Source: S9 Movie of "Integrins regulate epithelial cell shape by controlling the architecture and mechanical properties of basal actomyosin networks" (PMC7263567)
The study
The authors use the follicular epithelium of the Drosophila ovary, the single layer of follicle cells around each egg chamber, to ask what integrins do in organising actomyosin on the basal side of cells and in cell shape. They make mosaic tissue with clones of cells null for mys, which encodes the only beta integrin subunit in the ovary.

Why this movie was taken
To follow live control cells that touch mutant cells. It shows a cultured, stage 10 mosaic egg chamber (label S10; the text says 10B), focused on the basal surface. Single panel. Resille-GFP marks cell membranes; a separate GFP, in the same green, marks control cells, so GFP-negative (darker) cells are mys mutant. The caption does not explain the yellow arrow. The methods give z-stacks every 30 s for up to 1 h in general; no clock or scale bar is visible in the frames supplied, and the last one is black except for labels.

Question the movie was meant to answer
How, if at all, do the basal surfaces of control cells and neighbouring mutant cells behave over time?

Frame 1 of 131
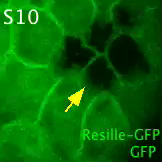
Follicle cells form a one-cell-thick sheet around the germline, with their basal surfaces on a basement membrane of laminin and collagen IV. Integrins grip this matrix and anchor parallel basal actomyosin bundles. In other work on stage 9-10 egg chambers, myosin pulses in these bundles make the basal surface contract and relax over several minutes, helping to elongate the egg. Here a small clone has lost mys, and so all its beta integrin, while its neighbours keep theirs, which tests whether a cell without matrix grip holds its basal area and how adjoining control cells respond.

At the start, about five mutant cells, lacking cytoplasmic GFP, sit together as a coherent patch. Resille-GFP still outlines their shared membranes, which meet at common vertices, so the mutant cells remain joined to one another. Most of them show a smaller basal profile than the large, rounded control cells beside them, which could mean they are already constricted or are being crowded. Near the arrow, control GFP grades into the mutant territory without a sharp edge. The control cell may be spreading basally under its neighbour, though out-of-focus light or a slanted boundary would look similar. Actomyosin is unlabelled, and one frame cannot show motion.

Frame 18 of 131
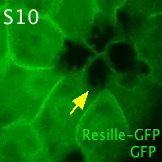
The control cells are advancing into the basal territory of the mutant clone, probably by pushing thin protrusions between the mutant cells and the matrix. Cytoplasmic GFP enters the dark areas as lobes, leaving the left and upper mutant cells with scalloped outlines. It cuts into the largest mutant cell from about midway, nearly separating a small dark remnant, and takes about a quarter of its exposed area. In the cell near the arrow, a GFP notch splits the lower edge, is deepest around frame 15 and is already shallower by frame 18, so this cell ends narrower but has begun to regain ground. The shared membranes stay near their original positions as GFP fills in beside them, which fits spreading underneath better than simple sideways displacement.

Integrin-equipped control cells can presumably grip matrix that mutant cells no longer hold, and actin-driven lamellae would explain the lobes, though actin is unlabelled. Mutant cells may shape these edges too: in a companion movie from this study, mys cells send actin spikes from their own cortex toward their centre. Passive mutant retraction or a focal change could also contribute. The short contact at the clone's centre shrinks almost to a four-way vertex, so the mutant cells remain joined but their junctions shift.

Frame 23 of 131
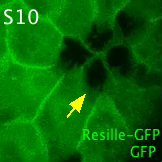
The control cells' coverage of the clone now changes unevenly, gaining over some mutant cells while retreating from another. GFP closes in on the right-hand mutant cell, whose dark basal area becomes smaller and rounder. The remnant cut off earlier grows faint and diffuse, and the upper mutant cell loses area along its outer side. The cell near the arrow and the left cell barely change overall, though the left cell's edge remains jagged. Just outside the main cluster, another mutant cell becomes darker and broader, as if a control protrusion had withdrawn, although a local focus shift could contribute. This fits lamellae that extend and retract rather than a steadily advancing front.

Below the arrow, a control cell narrows toward the clone as its bulging side straightens and its control neighbour gains area. A myosin-driven basal contraction is possible, but so is pulling or spreading by that neighbour. The mutant cells' central junction stays nearly four-way, with no clear neighbour exchange.

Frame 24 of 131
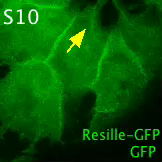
The epithelium shifts as a unit here, and the cells do not migrate or exchange neighbours. The control cells below the arrow, their vertices and the mutant cell they border keep almost the same shapes and spacing, so the whole-field jump within one frame probably reflects sample movement or reframing. The arrow has also been moved, so its new place reports nothing about cell motion. The mutant cell next to it keeps roughly its previous width and lower edge, so no further closure is visible.

More mosaic tissue now comes into view. Another GFP-poor cell lies wedged between control cells, its basal area sharply dark on one side but grading into GFP on the other, and mutant areas farther down have scalloped borders with control cells. If these borders are also lamellae, spreading is not peculiar to the first clone, though their motion is still unseen. The sharper membrane below the arrow could simply reflect refocusing rather than Resille recruitment.

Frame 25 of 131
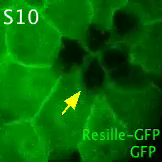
The mosaic epithelium moves back as a unit, bringing the first clone into view again. The control cells below the arrow keep their vertices and spacing, so frame 24 was a transient displacement of the egg chamber or a reframing, not tissue flow.

One part of the clone has changed since it was last seen in frame 23. The right-hand mutant cell's rounded dark area is now flatter, and a second, dimmer area has opened beyond it, where a diffuse patch was just forming beside the earlier remnant. GFP here is weak but not absent, so a control lamella may be thinning or withdrawing from the outer part of the mutant territory; a slight focal change at the reframing could exaggerate it. The loss of cover is local, because the left and upper cells change little.

The mutant membranes still meet at a nearly four-way junction, so the cells remain joined. Near the arrow, the dark area is teardrop-shaped, with a hazy GFP band between it and its flanking membranes. Dark areas smaller than the membrane outlines fit control lamellae lying beneath mutant cells, although defocused membrane signal could add to the haze.

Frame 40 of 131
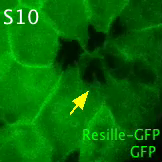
The control cells first lose cover over the outer right-hand mutant territory and then regain it, while a protrusion seems to cut beneath the mutant cell by the arrow. On the right, the outer area opens by frames 26-28 as a broad, dim field, separated from the inner dark area by a Resille-marked contact. GFP then enters both as streaks and dims most of them. The detached upper-right cell, broad at the start, shrinks to less than half its exposed area. Opening and closing at the same site fits lamellae that withdraw and return, although slow refocusing could explain some dimming.

Beside the arrow, a faint notch is already present in the mutant cell's lower edge by about frame 31. The pointed control cell below then sends up a narrow tip, longest near frame 36, and draws it back while the notch deepens and turns the teardrop into an inverted V. Because the notch starts before the tip is longest and deepens as it withdraws, the tip is unlikely to be the notch; which control cell owns it is unclear.

The left cell keeps its area, and the mutant membranes still converge near the clone's centre, so GFP gains ground without visible cell loss. Actin-rich control lamellae are the likely cause, but mutant retraction remains possible.

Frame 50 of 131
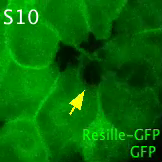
The control cells remodel their coverage of the clone instead of closing it steadily. Beside the arrow, the GFP notch disappears and the mutant cell's dark area changes from an inverted V to a narrower oval. The protrusion probably retracted while its neighbours filled in the sides, so a lamella can lose ground it had gained. One brief return of the notch coincides with the whole field reverting to its earlier arrangement, so it is more likely a misplaced frame than a second protrusion.

Elsewhere coverage increases: the detached upper-right cell shrinks to a slit, the upper mutant cell becomes a small star, and GFP veils the inner right-hand area, though the outer one stays diffusely dark.

The pointed control cell below draws its tip back, while its flanking neighbours share a clearer Resille-marked contact. Basal contraction or neighbour spreading could do this. The mutant membranes at the centre now form a longer oblique line, so junctions are rearranging without visible cell separation.

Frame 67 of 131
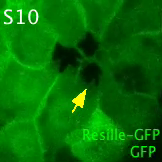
The control cells extend their cover over the clone, give some of it back, and then begin to advance again. The mutant cell by the arrow loses about a fifth of its exposed area by frame 56 and becomes a slanted patch, while the upper one flattens. Both then reopen: the arrow cell regains its area and more by about frame 62, becoming rounded, and the upper cell becomes a compact diamond. The right-hand dark area broadens again. When the arrow cell is smallest, its dark area lies well inside its Resille-marked membrane, which hardly moves. This favours a control lamella sliding beneath it over contraction of the whole cell, although defocus could add haze.

Late in the interval, new GFP notches cut into the left and arrow cells from below, and the arrow cell loses most of what it had regained while the upper cell stays open. The detached upper-right slit is no longer visible. Control lamellae probably hold matrix only temporarily through their integrin adhesions, but actin and adhesions are unlabelled.

The brighter control cell below widens its base, so its withdrawn tip need not mean overall contraction. The clone's central contact persists, and its cells remain joined.

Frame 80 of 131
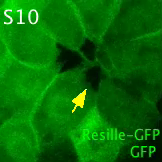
The control cells keep redistributing their basal cover around the clone, withdrawing in some places as they advance in others. The left mutant cell first expands by about a quarter, to a maximum near frame 73, as its lower notch fills out, while the upper cell beside it shrinks to a small star. The two then reverse: the left cell loses its outer margin to become a smaller triangle, and the upper one partly reopens. Opposite changes in adjoining cells point to local events, probably control lamellae, more than to a shift of focus. The arrow cell also reopens briefly, then tapers to a wedge pointing toward the bright control cell. On the right, GFP covers much of the broad dark area, leaving an oblique band.

Between the upper and right-hand areas, Resille still outlines a small cell whose interior is veiled by GFP, as expected if a control lamella lies beneath it, although out-of-focus GFP could contribute.

The bright control cell's lower flank withdraws as the neighbouring dark area enlarges, so its earlier widening was at least partly temporary. Such reversals probably reflect cycles of lamellar protrusion and adhesion turnover, with possible myosin-driven retraction; none is labelled. The clone's central contacts persist.

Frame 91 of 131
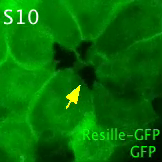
The control cells cover neighbouring mutant cells out of step. By about frame 84 GFP has cut lobes into the left mutant cell, taking about a third of its exposed area, and narrowed the upper one to an upright slit, while the arrow cell's dark area widens and gains a spur on its far side. The left and arrow cells then exchange roles: the left one reopens as a jagged star, and the arrow cell loses its spur and shrinks. The upper cell broadens into a wedge, but this regains little area and it ends smaller than it began. Opposite changes only a cell apart are hard to explain by focus drift, and suggest that control lamellae extend and retract locally, probably as integrin adhesions form and release.

The small GFP-veiled cell beside the upper one loses its clear outline, leaving a short membrane segment as GFP there brightens; it may be more deeply covered or slightly out of focus, so its loss from the sheet is not shown. The bright control cell's tip blunts and pulls back from the clone, exposing its flanking neighbours' contact, as it did once before. The visible mutant contacts persist.

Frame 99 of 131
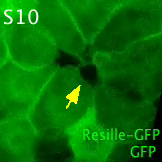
The control cells close over the upper mutant cell first and the left one later, while the arrow cell stays open. The upper cell's dark basal area narrows steadily from a wedge to a faint slit. Meanwhile the left cell loses its notches and expands to a smooth, broad shape, then shrinks quickly to a flattened wedge, mostly from its lower and outer sides. The arrow cell rounds up with little net loss, so coverage is again local, probably through separate cycles of lamellar protrusion and retraction.

Above the upper cell, the Resille-marked control membranes draw together as it closes. Here shrinkage of the mutant cell's basal end, or control neighbours meeting across it, may add to any spreading underneath.

The small veiled cell regains a curved Resille outline, so its earlier fading was not loss from the sheet, though refocusing may have helped reveal it. On the right, the dark band shrinks to a small patch. The bright control cell's tip points toward the clone again, reversing its previous withdrawal.

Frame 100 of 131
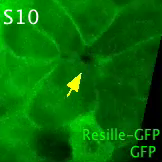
The control cells cover nearly all of the clone in this view, but it probably belongs to another moment, so no closure should be read between this frame and the last. In a single step the image edge moves, the arrow is repositioned and several control cells change shape together, far more than cells alter from frame to frame elsewhere.

The view still shows how far cover can go. The left mutant cell is reduced to a faint slit, the right-hand dark patch and the arrow cell's opening are gone, and one small dark spot remains. The spot lies just below the point where the upper control membranes meet, so it is most likely the upper mutant cell. The mutant area beside the bright control cell stays large and dark, so a general focus change alone is unlikely to explain the cover.

The control cell to the left, rounded before, tapers into the clone here, and its neighbours' membranes converge like spokes. Control lamellae have probably met beneath the mutant cells, perhaps with the mutant basal ends shrinking. Mutant contacts are too faint to show whether any cell has left the sheet.

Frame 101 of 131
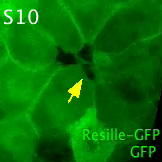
The control cells cover the arrow cell and uncover the upper one, judged against frame 99, because frame 100 does not fit between these views. The arrow cell's rounded dark area becomes a small, dim, slanted oval, while the upper cell reopens from a faint slit to a compact area. The left cell stays broad with a notched outline and changes little in size, and the far right-hand patch enlarges. Cover is again redistributed among neighbours and not gained everywhere at once. The change is large for so short a gap, so time may have been skipped and no speed can be inferred.

Thin Resille-marked contacts separate the three open areas, so these mutant cells are still present and joined. The near-complete cover of the last frame needs no sudden retraction here.

Beside the upper cell, the small territory that carried only a curved membrane now fills with GFP and stands out as a bright lobe. A control cell has probably extended there or thickened locally, although membrane folded into the focal plane could add to the signal.

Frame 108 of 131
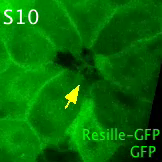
The control cells cover the arrow cell's basal area and then partly uncover it, within one continuous run. GFP veils it almost completely by about frame 104, and the upper cell dims soon after. Both then reopen, the arrow cell as a broad, mottled wedge pointing away from the clone. Strands of GFP left across it could be thin remnants of a retracting control lamella, or ruffled mutant membrane. The left cell does the opposite, rounding out smoothly to nearly twice its exposed area while the others are covered, then narrowing as they reopen, which again argues against a uniform focus change.

The GFP-filled lobe beside the upper cell brightens further and stays well brighter than the adjoining control cell. This suggests a thick piece of control cell pressed against the clone more than a thin veil under a mutant cell, though depth cannot be seen.

The bright control cell below stretches a longer, narrower tip toward the clone as the arrow cell reopens, so its reach does not simply track cover there. Beside it, the mutant area loses ground along its upper edge to GFP and a newly visible Resille-marked border, probably a spreading control cell.

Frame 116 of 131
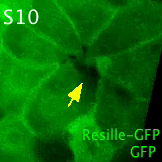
The control cells trade cover from one mutant cell to another, while the bright control cell draws back from the clone. The upper mutant cell opens until about frame 112. The left one stretches toward the clone's centre as GFP advances on its outer side, so it gains no lasting area. The arrow cell stays partly veiled, its mottled wedge smoothing into a diffuse strip along its far side. The balance then reverses quickly: by frame 116 the arrow cell is a broad, dark oblique band, while the left and upper cells are reduced to slits. These opposite changes again favour local cycles of lamellar extension and release, though mutant basal contraction could add to the late narrowing.

Frame 115 restores the arrangement of about frames 107-108 and is misplaced, so the left and upper cells do not reopen there; their closing continues directly from frame 114 to 116.

The bright control cell's tip shortens and blunts, exposing the Resille-marked contact beside it. Myosin-driven basal contraction or loss of adhesion could do this. The left control cell changes from rounded to tapered as its mutant neighbour closes, so control membranes now converge on the shrinking openings.

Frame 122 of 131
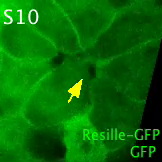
The control cells cover almost the whole clone, and two mutant cells then reopen. The oblique band of the arrow cell's basal area shrinks gradually, then is quickly veiled by GFP, and the outer right-hand patch fades too. By frame 120 only a small dark spot remains near the centre, just below the converging control membranes and continuous with the upper cell. As it closes, the left cell reopens as a compact patch and the arrow cell as a short slit.

The large control cell under the arrow appears to supply much of the cover: its GFP now extends as a broad lobe between those two openings, toward the converging control membranes. Lamellar spreading on matrix is the likely cause, though mutant basal contraction could contribute. The mutant area beside the bright control cell stays large and dark, which argues against a general focus change.

The isolated view in frame 100 fits here, around frame 120, so near-complete cover occurs once, as the end of a gradual closure, and lasts only a few frames. The reopening shows that even such extensive cover is reversible.

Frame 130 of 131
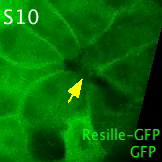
The control cells keep shifting their cover around the clone, and the mutant cells again reopen out of step. The left and upper mutant cells widen side by side, still separated by a thin Resille-marked contact. Meanwhile the arrow cell's slit shrinks to a spot, and a broad, diffuse dark area opens within about three frames on its far side, where GFP had covered the tissue. It probably reflects withdrawal of a control lamella, although its soft edges could mean that thin cover remains or that focus has changed.

Later, the left cell flattens and the upper one fades, but the far area persists to the end at about its full size, with its end nearest the clone drawn into a darker oblique streak. The left control cells' membranes also move inward and taper toward the clone. Shrinkage of the mutant cells' basal ends, or pulling by control neighbours, may therefore add to spreading underneath. The GFP-filled lobe beside the upper cell fades and flattens into a plain membrane line, so this extension was temporary too.

The bright control cell loses its tip and squares off, leaving a longer neighbour contact exposed, which fits retraction. Even this late, cover over the clone remains partial and reversible.

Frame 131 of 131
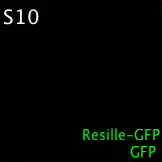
The epithelium cannot be followed here: the control GFP and Resille-GFP vanish together while the labels remain, so the recording has ended or this is a blank frame. It shows neither cell death nor loss of the reporter. The last usable view is therefore frame 130, where the mutant clone is still partly open, with control membranes converging on it and a broad dark area on its far side.

Over the whole movie, control cells repeatedly gained and lost basal territory beside integrin-null cells, often in opposite directions at neighbouring sites. This is best explained by control lamellae that grip matrix beneath mutant cells and later let go, probably combined with changes in the mutant cells' own basal area. Actin, myosin and adhesions were unlabelled and no side view was shown, so spreading underneath remains an inference. Frames 48, 100 and 115 are out of order but match views near frames 42, 120 and 107, so the order of events can be recovered; without a clock, their durations cannot.

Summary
Follicle cells normally hold the basement membrane through integrins that anchor basal actomyosin. Here control cells retain that grip, while about five neighbouring mys-null cells lack it. In frame 1 the mutant cells show broad basal areas joined by Resille-marked contacts. Control GFP cuts lobes into them by frame 18, and the outer right-hand area reopens around frames 25-28 before being covered again. The left, upper and arrow cells together keep about half their exposed area by frame 80 and about a quarter by frame 99. Cover is gained and lost repeatedly on the way: the arrow cell shrinks, reopens by frame 62 and shrinks again by 67, is veiled around frames 103-105, reopens by 116 and closes again by 121. Near-complete cover around frame 120 is brief, and dark areas reopen by frame 126. Control lamellae probably spread over matrix beneath the mutant cells and then release it, perhaps while mutant basal ends contract. Frames 48, 100 and 115 are out of order and fit near frames 42, 120 and 107. If the general 30 s interval applies, the movie spans roughly an hour, but it carries no clock. Frame 131 is blank.

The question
Control cells dynamically extend and withdraw basally into the area of neighbouring mutant cells, whose exposed basal surfaces shrink and reopen, with a net loss across the original clone. The paper's comparison movie supports a link to integrin. There, cells that lack only GFP sit among GFP-marked control cells, and its caption states that no spreading occurs. Three such cells together kept about 94% of their exposed area over 80 frames, and the most affected one kept about 70%, against about half by frame 80 here. That is one movie of each kind, with no shared clock.

Opposite changes in adjoining cells (frames 67-91 and 101-108) argue against simple focus drift. Spreading underneath is supported where GFP fills the space inside a nearly fixed mutant membrane (frames 50-67), but there is no side view. Mutant cells are not passive either: companion movies show actin protrusions from their own cortex, and one caption reports that more protrusion and myosin go with smaller basal area. Control spreading and mutant contraction therefore cannot be fully separated here.

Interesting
1. Mutant cells only a cell apart are covered out of step. The left cell loses about a third of its area while the arrow cell gains about a quarter (frames 80-84), and later nearly doubles while the arrow cell is veiled (101-105). Control lamellae may compete for a limited matrix area, or each may cycle independently, perhaps with mutant myosin pulses. Confidence is fairly high for the pattern, not the cause. Imaging labelled actin, myosin and talin in differently coloured control and mutant cells, with side views, would separate these.

2. Control membranes come to converge on the shrinking clone like spokes (frames 91-122), although mutant contacts remain visible until about frame 114 and again near 126. Mutant cells may pull their neighbours inward, or control cells may be closing basally as around a gap. Confidence is moderate. Laser cuts to mutant cortices or control membranes would show where tension lies.

3. One control cell below the clone brightens from about frame 45, peaks near frames 70-80 at roughly 1.6 times its starting peak signal, and then dims, while a distant control cell changes little. Its tip extends and withdraws more than once, so brightness does not simply follow reach. GFP may concentrate as the cell thickens during a slow basal contraction, though local focus could contribute. Confidence is low. Volume imaging with a myosin reporter would test this.

